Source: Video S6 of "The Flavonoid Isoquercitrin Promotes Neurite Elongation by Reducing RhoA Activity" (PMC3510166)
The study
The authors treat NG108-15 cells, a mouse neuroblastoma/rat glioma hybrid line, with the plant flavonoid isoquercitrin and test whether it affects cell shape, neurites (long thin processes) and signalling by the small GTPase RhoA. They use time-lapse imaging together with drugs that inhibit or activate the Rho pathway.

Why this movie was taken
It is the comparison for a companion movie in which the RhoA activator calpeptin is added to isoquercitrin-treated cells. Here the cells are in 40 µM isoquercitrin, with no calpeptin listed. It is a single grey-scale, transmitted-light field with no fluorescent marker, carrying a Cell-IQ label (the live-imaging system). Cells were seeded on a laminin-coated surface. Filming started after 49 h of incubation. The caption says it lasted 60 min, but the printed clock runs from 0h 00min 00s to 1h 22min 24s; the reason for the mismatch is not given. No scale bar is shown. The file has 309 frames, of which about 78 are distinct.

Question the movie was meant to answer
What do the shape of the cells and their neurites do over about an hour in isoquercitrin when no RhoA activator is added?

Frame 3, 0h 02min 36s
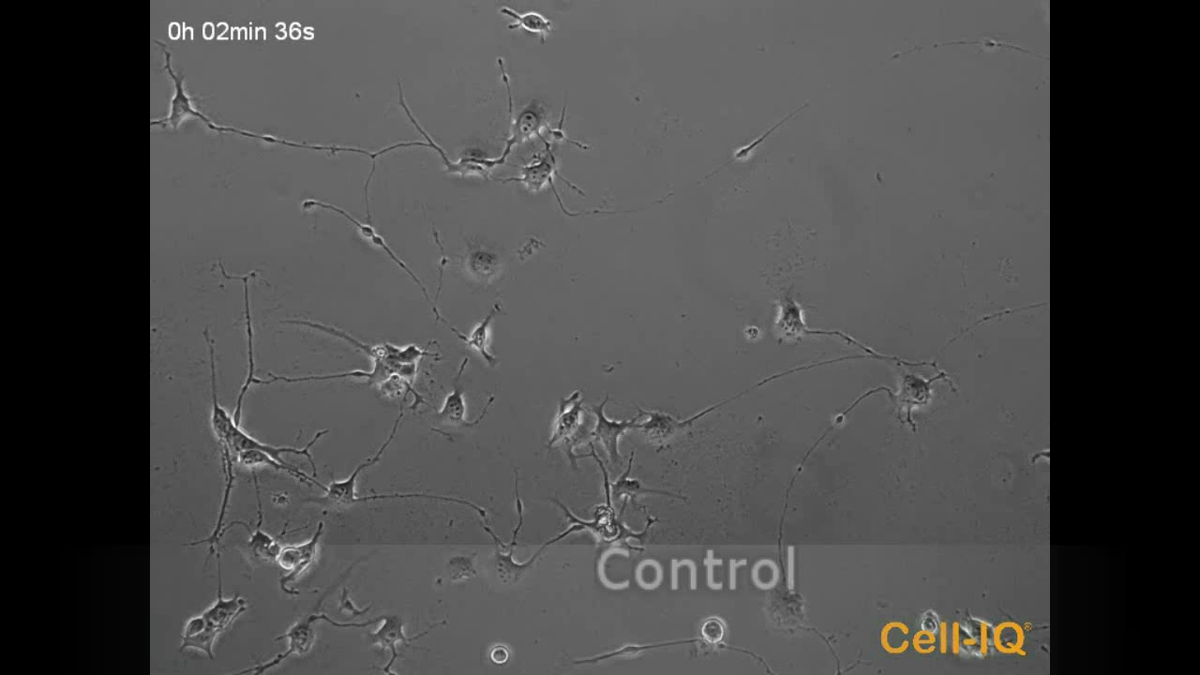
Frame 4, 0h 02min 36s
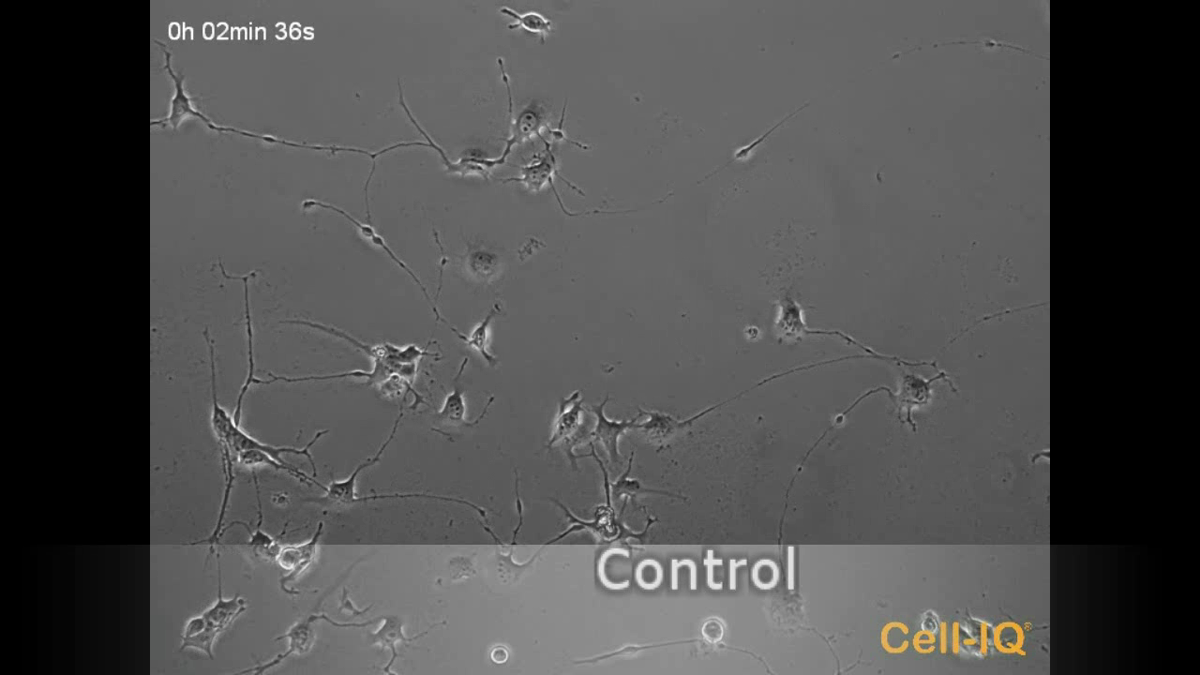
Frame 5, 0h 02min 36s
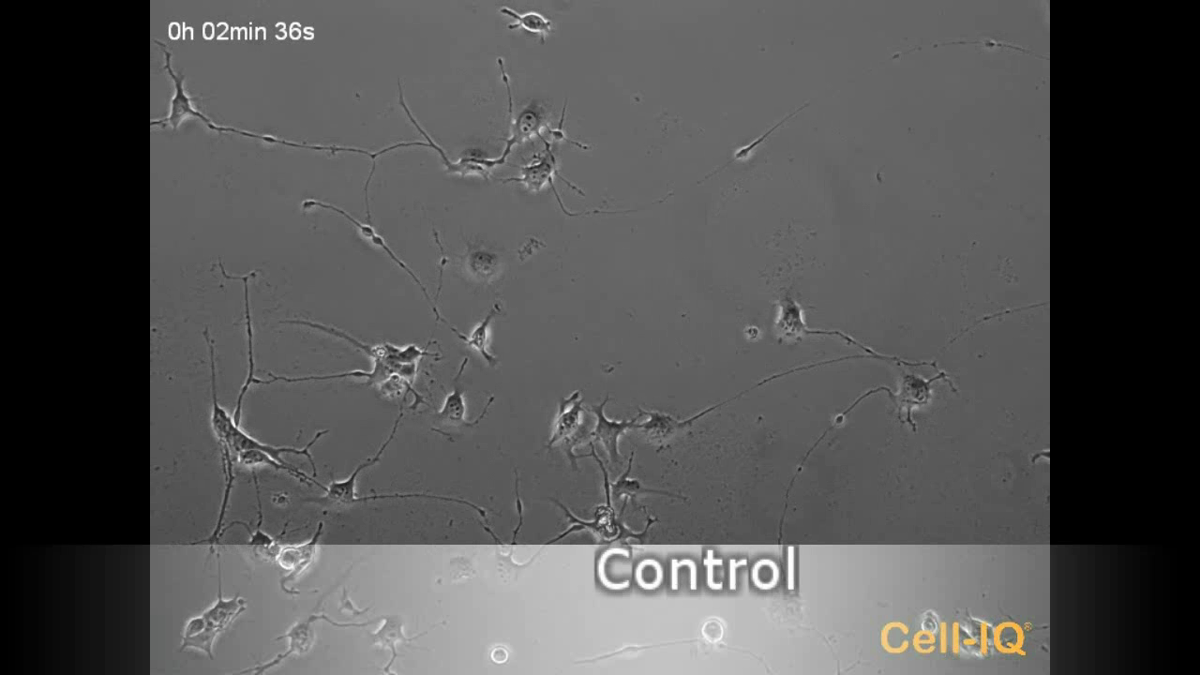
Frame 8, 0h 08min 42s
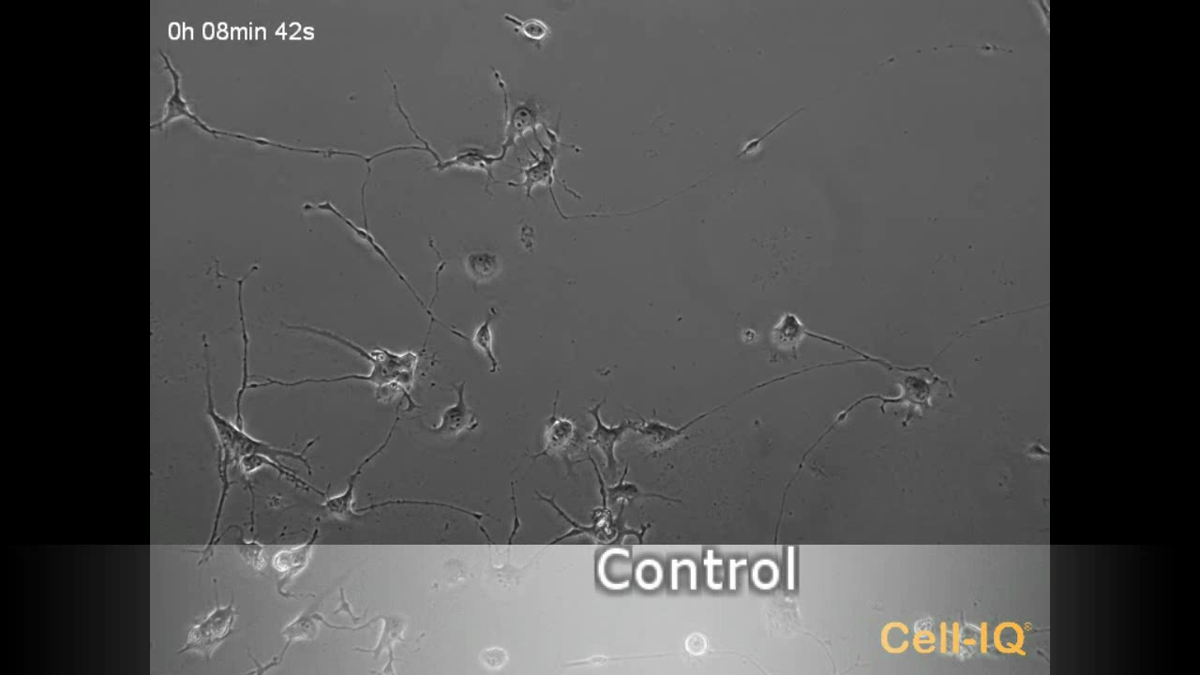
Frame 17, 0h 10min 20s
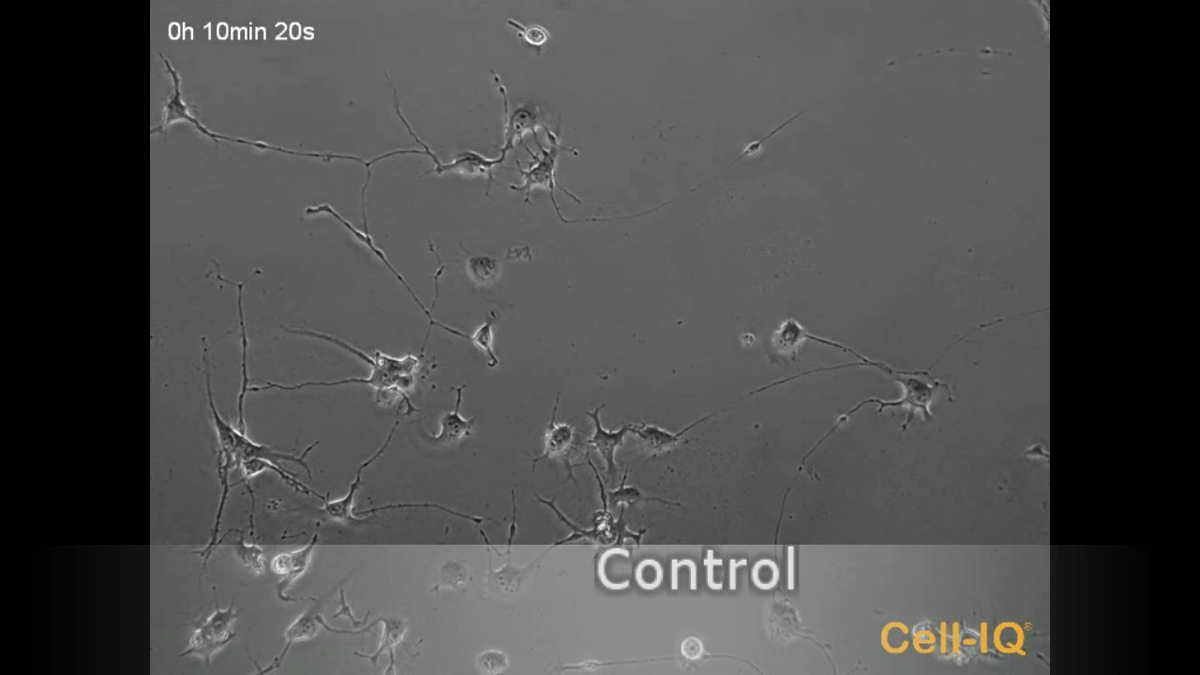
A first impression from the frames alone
Possible shared, transient contraction just after the 'Control' caption and a jump in the clock. Seen: the caption appears at 0h 02min 36s. The next sampled image is at 0h 08min 42s, although later steps are about 98 s. Across or just after this gap, several cells that are not obviously connected contract. The right-hand soma and the left cell of the central group round up, the spindle becomes compact and bright by 11min 58s, the small cell draws in its side processes, and the distal upper-left neurite pulls straight. Several are spreading again by 18-25 min. Against full synchrony, one bottom-edge cell flattens in the same interval, and the spindle had already swung by 2min 36s. Inference: the gap may mark a vehicle addition, medium exchange or other handling, and flow, temperature or serum factors could briefly raise actomyosin tension. If so, early rounding in the calpeptin movie would contain a handling component. The notes treat these events as independent local turnover.

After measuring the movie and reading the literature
Control plate was disturbed; cells did not contract together
The 'control' film was physically interrupted much as the drug film was, but only 1 of 17 cell areas had shrunk when filming resumed, no more than at other times, so the contractions noticed look like the ordinary restlessness of these cells.

What could not be tested comes first: there is no acquisition log, no blind scoring, no second control field and no RhoA readout, so no cause can be shown. What could be tested is whether contractions cluster after the jump in the clock. They do not.

The jump itself is real, and it was a physical event. The control clock runs from 2:36 to 8:42, then in steps of about 98 s. Across that gap the field slides sideways 3.7 px, where no other step exceeds 1.6 px, and the background dims by 8.1%. The calpeptin film has the same signature: gap 3:12 to 10:28, slide 12.75 px, dimming 4.2%, with the drug response after it. So 2 of 2 one-hour films were interrupted alike. The likely reading is a matched handling step; what was added to the control, if anything, is unknown from the passages read.

The cells the first reader named do change shape, but one was narrowing before the gap and the spindle bunched only at 10:20-11:58. A bottom-edge cell spread instead. Counted over automatically chosen cell windows, 1 of 17 lost more than 15% of its area across the gap, and 3-4 of 17 by 10-15 min. Later stretches of similar length do as much in 17-33% of cases. Whole-field net area loss was 4.1%, against 5.3% for later intervals. The same window test finds 7 of 14 shrinking at the calpeptin gap and 10 of 14 two time points later, so a strong shared contraction would have been seen; a weak one in a few cells would not.

Some measurements lean the other way. Frames on either side of the control gap are less alike (0.326) than any later pair of similar spacing (minimum 0.351), and two of the steps just after it fall below the later minimum. Remodelling was thus livelier early in the film. But the pair before the gap is also unlike (0.569 over 2.6 min), so the liveliness was not started by the gap, and the dimming could contribute. Figure 5's control curve has a small early dip within its error bars; Figure 6 has no control time course.

Transient collapse and retraction are known in this cell line (PMC3705140), and ordinary turnover explains the events. For the paper this is mildly reassuring: in this one field, the interruption did not mimic calpeptin.

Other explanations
1. Shared transient contraction caused by handling (about 8%). For: handling is real; 3-4 of 17 windows shrank by 10-12 min, in the upper part of the later range; the Figure 5 control mean drifts from about 78 to 66 µm/cell by about 14 min (read by eye). Against: 1 of 17 at the gap, no excess net area loss, 17-33% of later intervals do as much, Figure 5 error bars overlap.
2. Handling raised turnover without net contraction (about 12%). For: correlation 0.326 across the gap; steps 0.714 and 0.731 just after it. Against: the pre-gap pair is already low (0.569 over 2.6 min) and the brightness change could lower correlation.
3. Acquisition delay or removed frames with no handling (about 8%, as a rival to part a). For: no log. Against: the lateral and brightness steps, matched in S7.
4. Illumination or focus making cells look rounder. Could add to the bright rims at 8:42. Against as sole cause: the focus index is unchanged across the gap (0.358 to 0.358) and outlines visibly change in the named cells.

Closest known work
Nearest opened: PMC3705140 (passages). Same cell line; growth cones show both transient fold collapse and full pull retraction. Differs: growth-cone scale, transfected cells, no addition or gap tested.
PMC5641356 (opened by passages): S1P causes neurite retraction in sensory neurons, visible by 15 min, with a vehicle group that 'did not affect survival or outgrowth'. Same logic of vehicle versus RhoA-activating agonist; different cells, and no handling transient reported in the passages read.
PMC3510166 (opened): source.
PMC3164175, PMC7021812: abstracts only, RhoA-driven retraction or rounding.
Searches for a handling or medium-exchange contraction gave no direct match. Nothing is left as new biology; what remains is a technical note that the control film carries the same physical discontinuity as the drug film.

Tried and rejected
Registration including the black borders locked x near zero; the shifts and correlations from it and the per-cell correlations in a check are discarded. Window positions in a check were misplaced. The hand-placed windows (0 of 15 shrinking) and blob areas (includes one border object) used that registration and are superseded by checks. Calpeptin registration in a check hit its 10-px limit; a check widened it. Raw brightness thresholds mix area with the dimming. Gap correlation is 0.31-0.34 depending on crop and interpolation: a check put it level with the later minimum, checks below it. Cells under the caption were viewed, not measured. Later windows overlap, so the 'share of later intervals' figures are descriptive, not p values.

